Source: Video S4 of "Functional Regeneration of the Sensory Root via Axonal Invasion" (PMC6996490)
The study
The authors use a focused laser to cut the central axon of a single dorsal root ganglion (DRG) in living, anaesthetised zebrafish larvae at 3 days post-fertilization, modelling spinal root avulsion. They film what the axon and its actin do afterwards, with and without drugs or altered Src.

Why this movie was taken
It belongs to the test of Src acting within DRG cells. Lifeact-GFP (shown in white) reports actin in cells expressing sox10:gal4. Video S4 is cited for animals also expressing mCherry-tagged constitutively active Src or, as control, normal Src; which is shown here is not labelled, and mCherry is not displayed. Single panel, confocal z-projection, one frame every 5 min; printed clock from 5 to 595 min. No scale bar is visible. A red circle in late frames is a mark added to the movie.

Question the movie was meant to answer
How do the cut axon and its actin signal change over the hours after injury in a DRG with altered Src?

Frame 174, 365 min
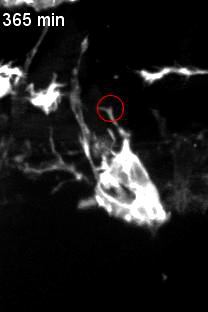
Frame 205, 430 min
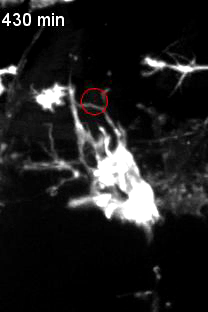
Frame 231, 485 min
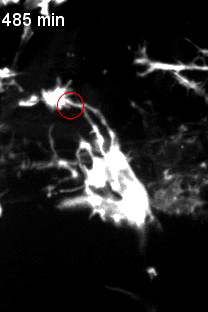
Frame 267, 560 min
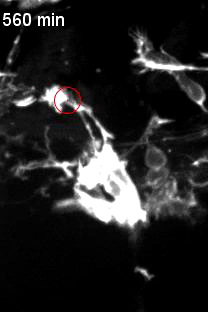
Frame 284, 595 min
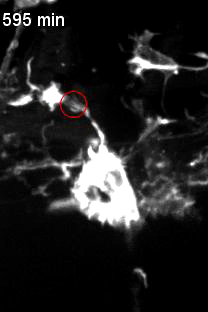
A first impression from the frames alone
The neighbouring cell forms a cup-like actin cap over the stalled axon tip, then lets go within about one time step. Seen: the tip reaches the neighbour by about 475 min. Between 510 and 560 min the neighbour's saturated Lifeact forms a crescent over the axon end with a dim veil beside it, and the tip does not advance. At 575 min the neighbour is compact again and the tip is dim and fanned. Inference: the neighbour may clasp, restrain or partly engulf the growth cone, so the long actin focus may belong to the partner cell and not to an axonal invadopodium. This would matter for any assay that scores tip Lifeact duration with a shared sox10 driver. Alternatives are adhesion to a guidepost cell, or overlap in depth.

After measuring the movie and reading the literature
Drawn circle makes a false cap on axon
In one movie a regrowing sensory axon touches, or overlies, a very bright neighbouring cell for about 95 minutes and then separates within one 5-minute frame, but the "cup" over its tip is largely made by the authors' red circle cutting across the overexposed cell.

The decisive tests are missing: no z-stack, no separate labelling of the two cells and no ablation. Touch, ownership of the actin and any restraint of the axon are therefore untested. Everything below concerns one contact in one of four movies.

What is seen is a meeting and a separation. The dark gap between a bright neighbouring cell and the circled axon closes at about 465-475 min and stays bridged in 20 of 20 frames to 570 min. At 575 min it reopens in one 5-min step, bridge luma falling from 144 to 58. The tip hardly moves meanwhile. The cell had been moving toward the ganglion beforehand, which favours touch, but overlap in depth remains possible.

The cup is not confirmed. The authors' red circle lies across the saturated body from about 485 to 570 min and forms the left edge of the "crescent". With the ring removed, 0 of 18 contact frames show a front notch of 5 px or more, against 1 of 15 non-contact frames. The same measure finds painted cups with 6- or 8-px arms in 12 of 12 trials. A synthetic ring cuts out a bright piece in 15 of 15 non-contact frames. The cap disappears when the circle jumps 9 px off the cell, and the spike below the contact persists afterwards.

Some measurements go the other way. Ten of 18 real pieces are larger than any synthetic one, the notch reaches 3-4 px at 545-555 min, and cups with 4-px arms were missed in 2 of 6 trials. A thin cup, or one filled by the bright axon, is not excluded.

The reader's worry about ownership survives only weakly. Partner body fills 20-39% of the drawn circle, and its mean brightness rises four- to five-fold. But the signal outside the body also rises about threefold, and the link brightens at 520-545 min. The authors' measuring region is not given in the passages read.

The companion branch shortens at the same time, so I infer ordinary axon withdrawal, as described for failed axons, rather than release by the neighbour.

Figs 1, 2, 3 and S3 plot no neighbour contact. No cap was seen in sampled frames of the 3 other movies. The nearest opened paper shows oligodendrocyte-lineage contact with this region in the same line during development. What remains is one unidentified contact after injury; the headline shape is best read as an artefact.

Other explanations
1) Clasp or partial engulfment: about 8%. For: tip stalls; small notch at 545-555. Against: 0 of 18 contact frames with a notch of 5 px or more; spike persists after separation. A thin cup is not excluded.
2) Adhesion to a guidepost or glial cell, then ordinary axon withdrawal: about 57%. For: long bridge; the companion branch detaches and shortens at 570-585; failed axons retract in this model. Against: cell identity and depth unknown; n = 1.
3) Overlap in depth only: about 30%. For: z-projection and shared label. Against: approach of the cell and one-step break.
4) Tension that snaps: about 5%. For: cell minus ganglion -57.4 px at 570 and -59.7 at 575. Against: already -60.9 at 565, a one-frame lurch.
5) Drift, bleaching or spliced frames as the cause of the break: not supported; drift is about 10 px over 475-575 and frame differences are even. Bleaching was not separately measured.

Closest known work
Nearest opened: PMC9207214 (by keyword). In the same sox10:gal4; uas:lifeact-gfp line, oligodendrocyte precursors extend processes to the DREZ and settle on DRG axons in development. Same: label, region, glia-axon contact. Differs: uninjured; no contact with a regenerating tip followed by separation in the passages read. What is left as new is only a single unlabelled contact after injury, n = 1.
PMC5108923 (by keyword): review citing entrapment of sensory axons by NG2 cells (Filous 2014) and immobilisation of root axons at the CNS/PNS border (Di Maio 2011); those primary papers not opened. Differs: mammal.
PMC7076157 (by keyword): review noting growth-cone stalling and collapse on contact with oligodendrocytes in live imaging. Differs: culture.
PMC4181976 (abstract only): zebrafish OPC processes retract on touching motor exit point glia. Differs: glia-glia.
PMC6362287 (abstract only): invadopodia in pioneer DRG axons, the basis of the assay.

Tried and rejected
A green-channel threshold split the body along the ring and was replaced by luma plus inpainting. A first by-eye synthetic-ring control at 4 times was replaced by a counted one at 15 times with a painted-cup sensitivity test. Crescent eccentricity did not separate real from synthetic (0.57-0.92 and 0.63-0.85), while area did in 10 of 18 frames, which goes against my reading. Sustained recoil was not supported. Speck tracking failed at 350 min and is noisy near 545, so the ganglion frame was preferred. An earlier meeting of the first axon with a dim process reaching toward the same cell (frames 83-102, about 175-215 min) was not counted as a repeat: no cap, and the process may be severed axon.

